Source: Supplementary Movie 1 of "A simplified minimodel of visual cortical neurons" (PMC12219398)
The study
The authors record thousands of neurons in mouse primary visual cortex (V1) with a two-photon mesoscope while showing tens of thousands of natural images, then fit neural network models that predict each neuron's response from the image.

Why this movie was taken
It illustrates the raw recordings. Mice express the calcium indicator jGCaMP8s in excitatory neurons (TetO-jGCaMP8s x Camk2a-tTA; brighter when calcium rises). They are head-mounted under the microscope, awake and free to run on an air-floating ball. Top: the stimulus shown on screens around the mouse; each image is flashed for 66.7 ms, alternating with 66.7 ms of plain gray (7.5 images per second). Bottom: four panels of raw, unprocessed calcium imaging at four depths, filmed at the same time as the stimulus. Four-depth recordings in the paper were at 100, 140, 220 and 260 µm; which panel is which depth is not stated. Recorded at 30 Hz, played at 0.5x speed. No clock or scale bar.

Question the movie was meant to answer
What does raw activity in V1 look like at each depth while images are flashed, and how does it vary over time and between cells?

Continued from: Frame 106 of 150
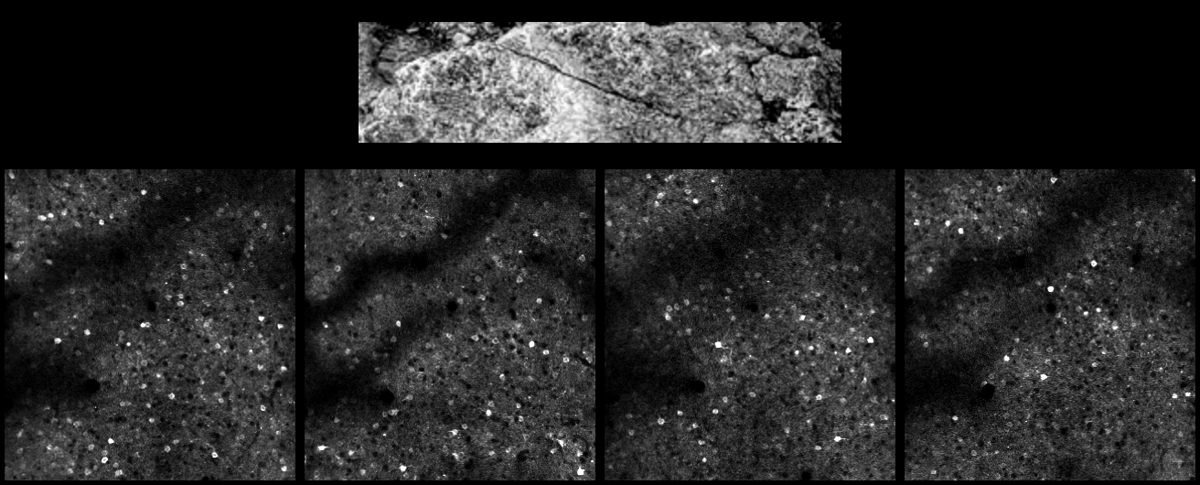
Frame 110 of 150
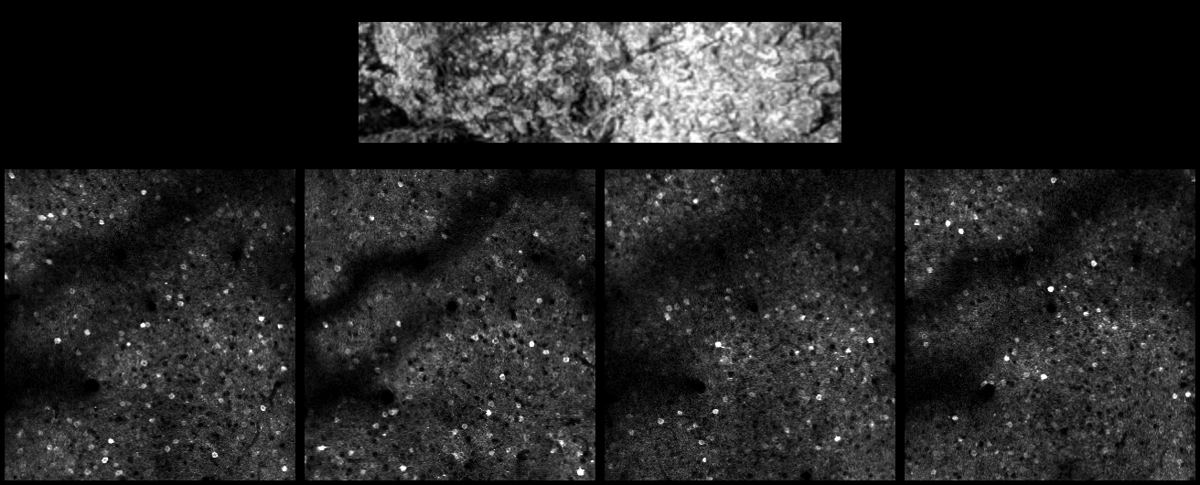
V1 gives almost no shared response to the seventeenth image, and its activity falls close to the level before flashing. Third-panel neuropil above the upper vessel band sinks while the image is on and keeps sinking past the usual lag; only a slight lift appears by the current frame. Lower tissue in the first and second panels also dims. The image may have matched few local neurons, or the population may be in a lower-gain state, since the fifteenth image failed in the same way.

A few cells still respond. To the lower left of the third panel's close pair, a soma becomes a clear ring about 100 ms after the image's onset and persists, and one frame later a ring to the upper right of the bright isolated cell strengthens. Both may have fired to this image, although spontaneous spikes could do the same. The ring above and to the left of the isolated soma, which lit after the sixteenth image, fades over about 130 ms, as expected after a short burst. In the fourth panel, a small patch of neuropil and somata left of centre brightens slightly late. The eighteenth image is too recent to matter.

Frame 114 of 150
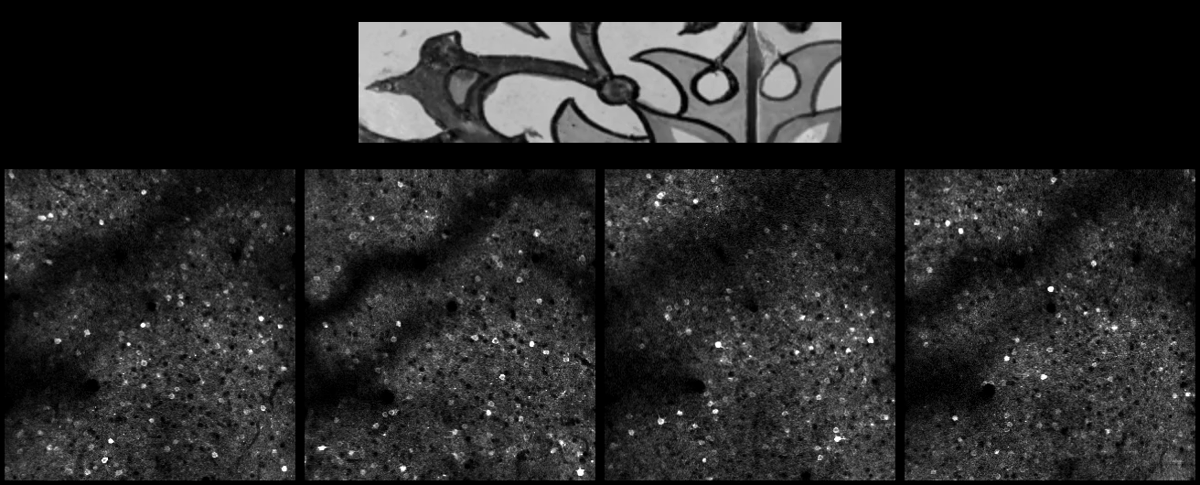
V1 answers the eighteenth image, a dense texture, with a clear response that ends its lowest point since flashing began. While the texture is on, neuropil is dim. A close neighbour of the third panel's brightest upper-left soma jumps two movie frames after onset, and about three frames (100 ms) after onset the neuropil rises at all four depths together, continuing to climb into the current frame. The close pair and nearby cells stand out more strongly. The nineteenth image has only just appeared, so it drove none of this. A strong response straight after a failed one makes lasting depression unlikely and points to the image or to a rapid change in gain.

At the same lag, a soma in the third panel's lower left becomes bright and stays so, probably reporting fresh spikes and slowly clearing calcium. Meanwhile, some of the neuropil and small somata left of the fourth panel's centre that rose late in the previous interval fade, so that activity was short-lived. The texture fills the whole screen, yet tissue above the vessel band rises more than lower tissue, so patchiness may reflect feature preference or local ongoing activity as well as the visual map.

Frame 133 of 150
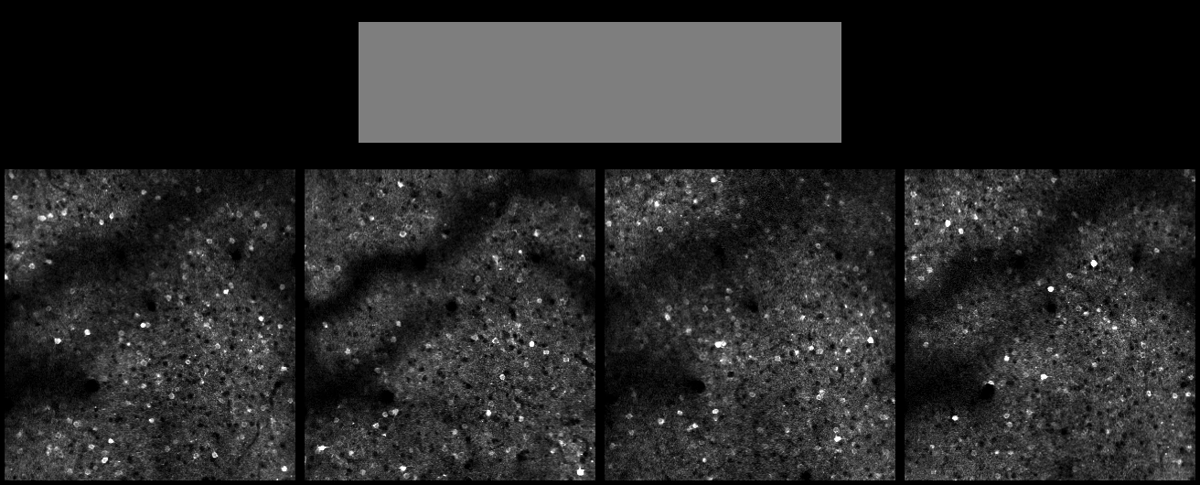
V1 responds to each of the last five pictures, so its activity climbs back from the low point. Neuropil at all four depths rises about three frames after the nineteenth image and again after the ornamental image, the leaves and the roses, and sags before each next response. In the third panel's upper-left tissue the peaks rise from about 1.5 to 1.6 times the level before flashing. A blurred branch-like picture, the twenty-third, was on in the two frames before the current gray, and a new rise is just beginning at its two-frame lag.

The close pair there parts company. One member, brightest just after the nineteenth image, fades gradually over about half a second, while the other stays bright. The first cell's brightness therefore reflected a burst and slow calcium clearance, not strong sensor expression.

Elsewhere, the bright soma between the second panel's vessel bands dims slightly while a cluster to its lower left brightens. Cells near the third panel's lower right go dark. New bright somata appear left of centre in the first panel and lower left in the fourth, so activity has passed to a different sparse set.

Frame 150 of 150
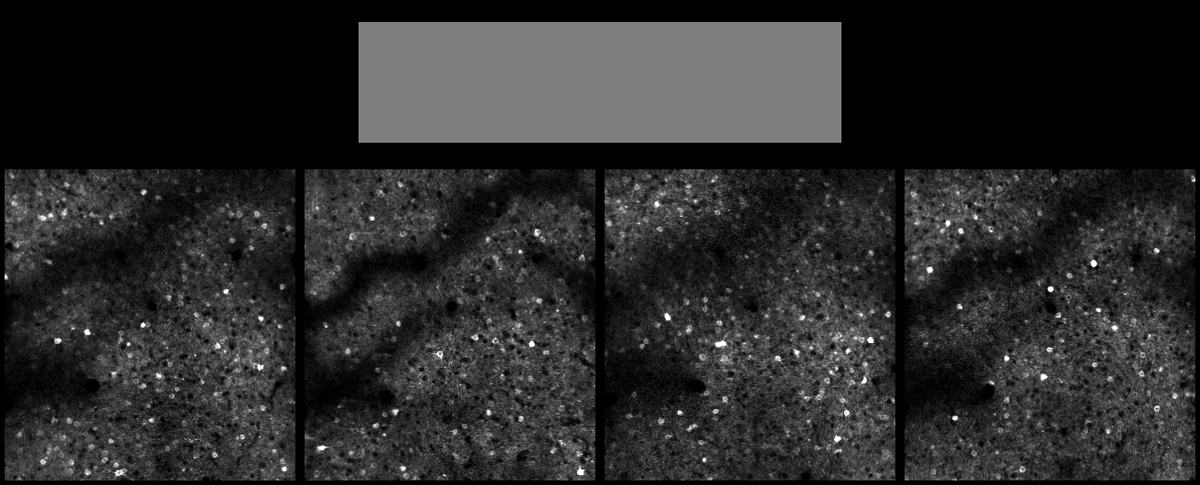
V1 ends the movie responding to a new image while some neurons still report earlier activity. Neuropil peaks just after the previous interval, from the twenty-third image, and rises modestly after the arched windows. The keypad and the spiny stem that follow evoke almost no shared response. After the bark picture, the third panel's upper-left neuropil brightens again two frames after onset and many somata light up at its right and lower right by the current gray. Bark probably drove both patches, though a change in arousal could contribute.

Single cells keep their own timing. The ring below the third panel's brightest upper-left soma, lit as the interval began, fades over about 300 ms, consistent with a short burst. A soma at the left, just below the vessel band, is already bright but steps up two frames after the arched windows appear and holds that level to the end, so that image may have driven more spikes in it. In the second panel, a soma to the right of the upper band lights at the same lag and remains lit over 400 ms later. Repeated firing or slow calcium clearance could explain both, so attributing activity to images needs repeats and models of overlapping responses.

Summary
Excitatory V1 neurons combine visual input relayed through retina, thalamus and layer 4 with recurrent, inhibitory and behavioural-state signals. Spikes admit calcium, which jGCaMP8s reports with a fast rise and slower decay (half-decay about 200 ms in mouse brain, PMC10060165). Times assume 33 ms per frame. For the first 40 frames (1.3 s) the screen is gray, yet sparse somata switch on and off separately at all four depths, so V1 is already active without images; brief dimming of many cells together near 0.8 and 1.15 s probably reflects brain movement. Twenty-seven images follow. Neuropil and many somata brighten about 70-100 ms after the first image (frame 45, 1.5 s), and the second adds a different mix (frame 49). Responses sum, so neuropil almost doubles and bright somata more than double by the fifth image (2.0 s). Activity then declines to about 1.2 times the pre-flash level at 3.7 s and partly recovers, to about 1.5 times, by 4.4 s. On this slow trend, single images evoke strong responses (eighth, eighteenth) or almost none (seventh, thirteenth, fifteenth, seventeenth). Individual somata may stay lit for several flashes, so the active set turns over gradually through 5.0 s.

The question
The movie answers this partly. At every depth, raw activity is a sparse, changing set of bright somata on a fluctuating neuropil glow, and the four depths rise and fall together. Over time, neuropil often rises two to three frames after image onset and sinks before the next response (frames 45-58), but its strength varies by image (frames 58-74, 98-114). Between cells, some flare briefly, some stay bright for 300 ms or more, and others hardly vary. Activity before flashing (frames 1-40) shows that not all of it is evoked. Unlabelled panels prevent assigning differences to depth, and without repeats, image selectivity cannot be separated from ongoing activity.

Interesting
First, neuropil patches respond differently: the first image drove lower tissue more, while the second, tenth and sixteenth favoured tissue above the upper vessel band. The bias from image to image is similar at all four depths, as expected for a column of cortex sharing one part of the map of visual space, though local ongoing activity is not excluded. I am fairly sure of the pattern, unsure of the cause. Map receptive fields, then flash contrast at matched positions.

Second, the shared response builds up over five images, sinks for about 1.7 s and partly returns, while image-by-image responses fail and recover within one or two flashes. Adaptation or falling arousal could set the slow trend; image preference or quick gain changes could set the rapid one, where lasting synaptic depression looks less likely. My confidence in the causes is low with one presentation. Repeat and shuffle these images while tracking running and pupil size.

Third, one soma near the fourth panel's vessel bands is bright, apparently filled and nearly constant in every frame, even as flashing begins. It may fire constantly or overexpress the sensor, with indicator entering the nucleus, though display saturation could hide a ring and small changes. The persistence is clear, the cause a guess. Targeted electrical recording and a nuclear marker would test it.

